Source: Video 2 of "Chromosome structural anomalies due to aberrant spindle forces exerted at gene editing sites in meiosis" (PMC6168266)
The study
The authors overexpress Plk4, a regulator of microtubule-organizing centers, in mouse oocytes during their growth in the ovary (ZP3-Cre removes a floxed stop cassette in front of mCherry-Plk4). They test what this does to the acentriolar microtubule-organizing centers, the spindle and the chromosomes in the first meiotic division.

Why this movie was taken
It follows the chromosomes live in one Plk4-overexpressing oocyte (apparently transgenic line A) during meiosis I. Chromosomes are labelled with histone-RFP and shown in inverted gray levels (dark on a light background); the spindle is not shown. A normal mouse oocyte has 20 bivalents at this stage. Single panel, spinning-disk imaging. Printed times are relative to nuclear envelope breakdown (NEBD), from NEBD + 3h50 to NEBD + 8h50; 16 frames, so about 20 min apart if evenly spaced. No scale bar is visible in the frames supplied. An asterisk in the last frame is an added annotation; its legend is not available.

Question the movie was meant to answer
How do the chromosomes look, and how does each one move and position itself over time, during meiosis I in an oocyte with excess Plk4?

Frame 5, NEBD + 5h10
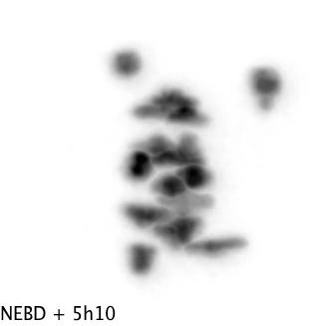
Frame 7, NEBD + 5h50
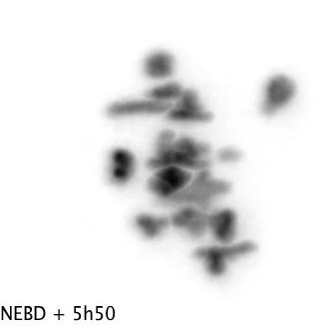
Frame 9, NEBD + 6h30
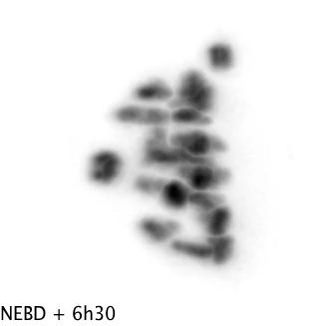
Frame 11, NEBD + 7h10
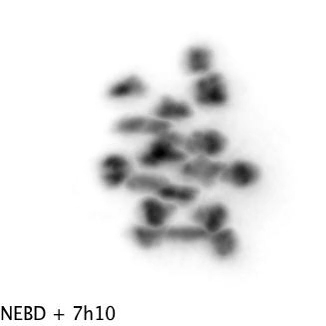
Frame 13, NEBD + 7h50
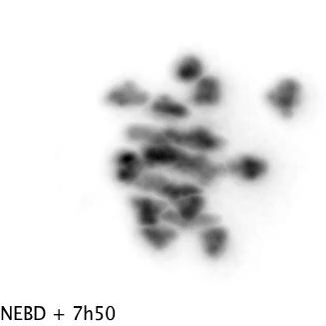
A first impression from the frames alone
The tail of the shuttling bivalent turns toward the opposite flank before the bivalent goes there. Seen: while stranded, the bivalent's short tail points along the band at 5h10 to 5h30, swings toward the band by 5h50 and is longest and most crosswise at 6h10. By 6h30 that position is empty, and at 6h50 a body of similar size lies on the opposite flank. At 8h50 a similar body on that flank carries a side lobe on its outward side, away from the band. If it is one object, the tail trails toward the opposite pole before crossing and leads after it. Known: in centromere-labelled bivalents such a tail can end at a kinetochore. Inference: the tail may show a newly captured kinetochore pulling for tens of minutes before the old attachment releases, so the switch would be slow gain followed by fast release.

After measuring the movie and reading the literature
Stranded chromosome body turns once before crossing
In one mouse egg, a chromosome body stranded beside the others stayed in place while its short tail swung about 50-60 degrees inward, and it was then apparently found on the other side; this swing was clear before only one of three apparent crossings, and what pulled it was not visible.

In this Plk4-overexpressing oocyte one large chromosome body appears now on one flank of the metaphase band, now on the other. The first reader proposed that its tail turns toward the far side before the body goes there. I see this clearly before one of three apparent crossings. The mechanism offered, a new attachment gained before the old one is released, needs kinetochore and microtubule labels and faster sampling; it cannot be tested here.

The clear case is real in the pixels. From 5h10 to 6h10 the body stays 7-8 um right of the cluster centre, moving about 1 um per frame. Its tail turns from along the band (-90 degrees; about -84 at 5h30, where three of eight thresholds disagree) to -121 and then -143, and reaches 1.9 core radii. Control bodies give at most 1.51, and the neighbouring bivalent turned about 10 degrees.

The rest is weaker. At 6h50 the body touches a neighbour and its tail cannot be scored. Before the last crossing the tail is nearly absent at 7h30, then partly inward at 7h50 and 8h10 without turning further, within the control range. At 8h50 it points outward, as reported. At 4h50 a weak tail points partly inward while the body moves outward, against the rule.

That this is one object is inferred. Its signal leaves the right at 6h30 while a blob near the band end rises from 96 to 189, and 115 appears on the left at 6h50; later values fit less well, ending at 142.

Ordinary re-orientation of a bivalent that has not bi-oriented is the best reading, at even odds. Passive tumbling is possible. So is the large piece of broken chromosome 9, which would have a single kinetochore pair, though its expected signal is lower than measured. Fixed oocytes in Videos 5 and 6 show CREST spots beside pointed ends in projection, but a 3D proximity test found one at only some ends and none in Video 6, so the link from tail to kinetochore is not established.

The paper describes only the small fragment's movement; the tailed body is visible but unmarked in Fig 4A. The nearest paper opened, PMC5957430, scores re-orientation jumps in fly spermatocytes, once with the partner kinetochore pulled the other way in between, and says mouse oocytes re-orient repeatedly. What is left as new is one slow, late example. Kinetochore and microtubule imaging every 1-2 min over many excursions would decide it.

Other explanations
(1) Passive 3D tumbling unrelated to the crossing: 0.25. For: 1 of 3, shortening at frame 6, unstable angle at frame 12, counter-case at frame 4. Against: steady turn and lengthening over frames 6-8 with the body still. (2) The body is the large fragment of broken chromosome 9, with one kinetochore pair, so turning and crossing are one pair swapping poles: 0.2. For: the small fragment is in this oocyte, Fig 4C large fragments are often off-plate, the Video 4 large fragment shows one CREST spot, one Fig 4I large fragment is tapered, and the outward tail at frame 16 fits a leading kinetochore. Against: signal 108-142 is about or above one twentieth of the total, while about 0.77 of an average bivalent is expected (inference from break position); the body at the top of the band (77-87 in frames 4-9, excluding frame 7) fits better; the Video 4 fragment is rounded with no tail; a leading kinetochore does not fit frame 4. Signal is rough: 8-bit display, projection type not stated. (3) Two different bodies on the flanks: 0.05. For: 20 min gaps, overlap at frames 9, 11 and 15, the 142 value. Against: signal bookkeeping at frames 8-12. (4) Field rotation, drift or threshold noise for frames 5, 7, 8: very unlikely.

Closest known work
PMC5957430 (nearest; opened in passages): Drosophila spermatocyte kinetochore tracking. Same: plots kinetochore-axis angle, scores re-orientation as a jump to one pole then the other, one event in each of five cells; in one of these five the partner kinetochore was pulled slightly toward the opposite pole between jumps. States that mouse oocyte meiosis I involves multiple re-orientation cycles, citing Kitajima 2011 (not opened). Differs: minutes, normal cells, kinetochores visible. Left as new: one slow, late example in a Plk4 oocyte. PMC8003821 (opened in passages): review of error correction and oscillation citing Nicklas and Koch 1969; no tail timing in the passages read. PMC12457643 (opened in passages): mouse oocyte misalignment with altered Kif11 dose; no tail result in passages read. PMC2107850 (Nicklas and Koch 1969): tried, not in the open collection. PMC8061696 and PMC4507009: search openings only.

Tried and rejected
Whole-field rotation at frames 5-8: neighbour turned about 10 degrees. Threshold noise: rejected for frames 5, 7, 8, 16 only; weaker tails fall within the control range. Tail as the small fragment: it is elsewhere at frame 8 (286,172). Spindle axis from cluster PCA: too round (ratio 1.25-1.75), so pole directions in a check rest on assumed poles. Naming the body by signal: not decisive. 3D centromere test of tail ends in fixed movies: mixed, did not establish the tail-kinetochore link.

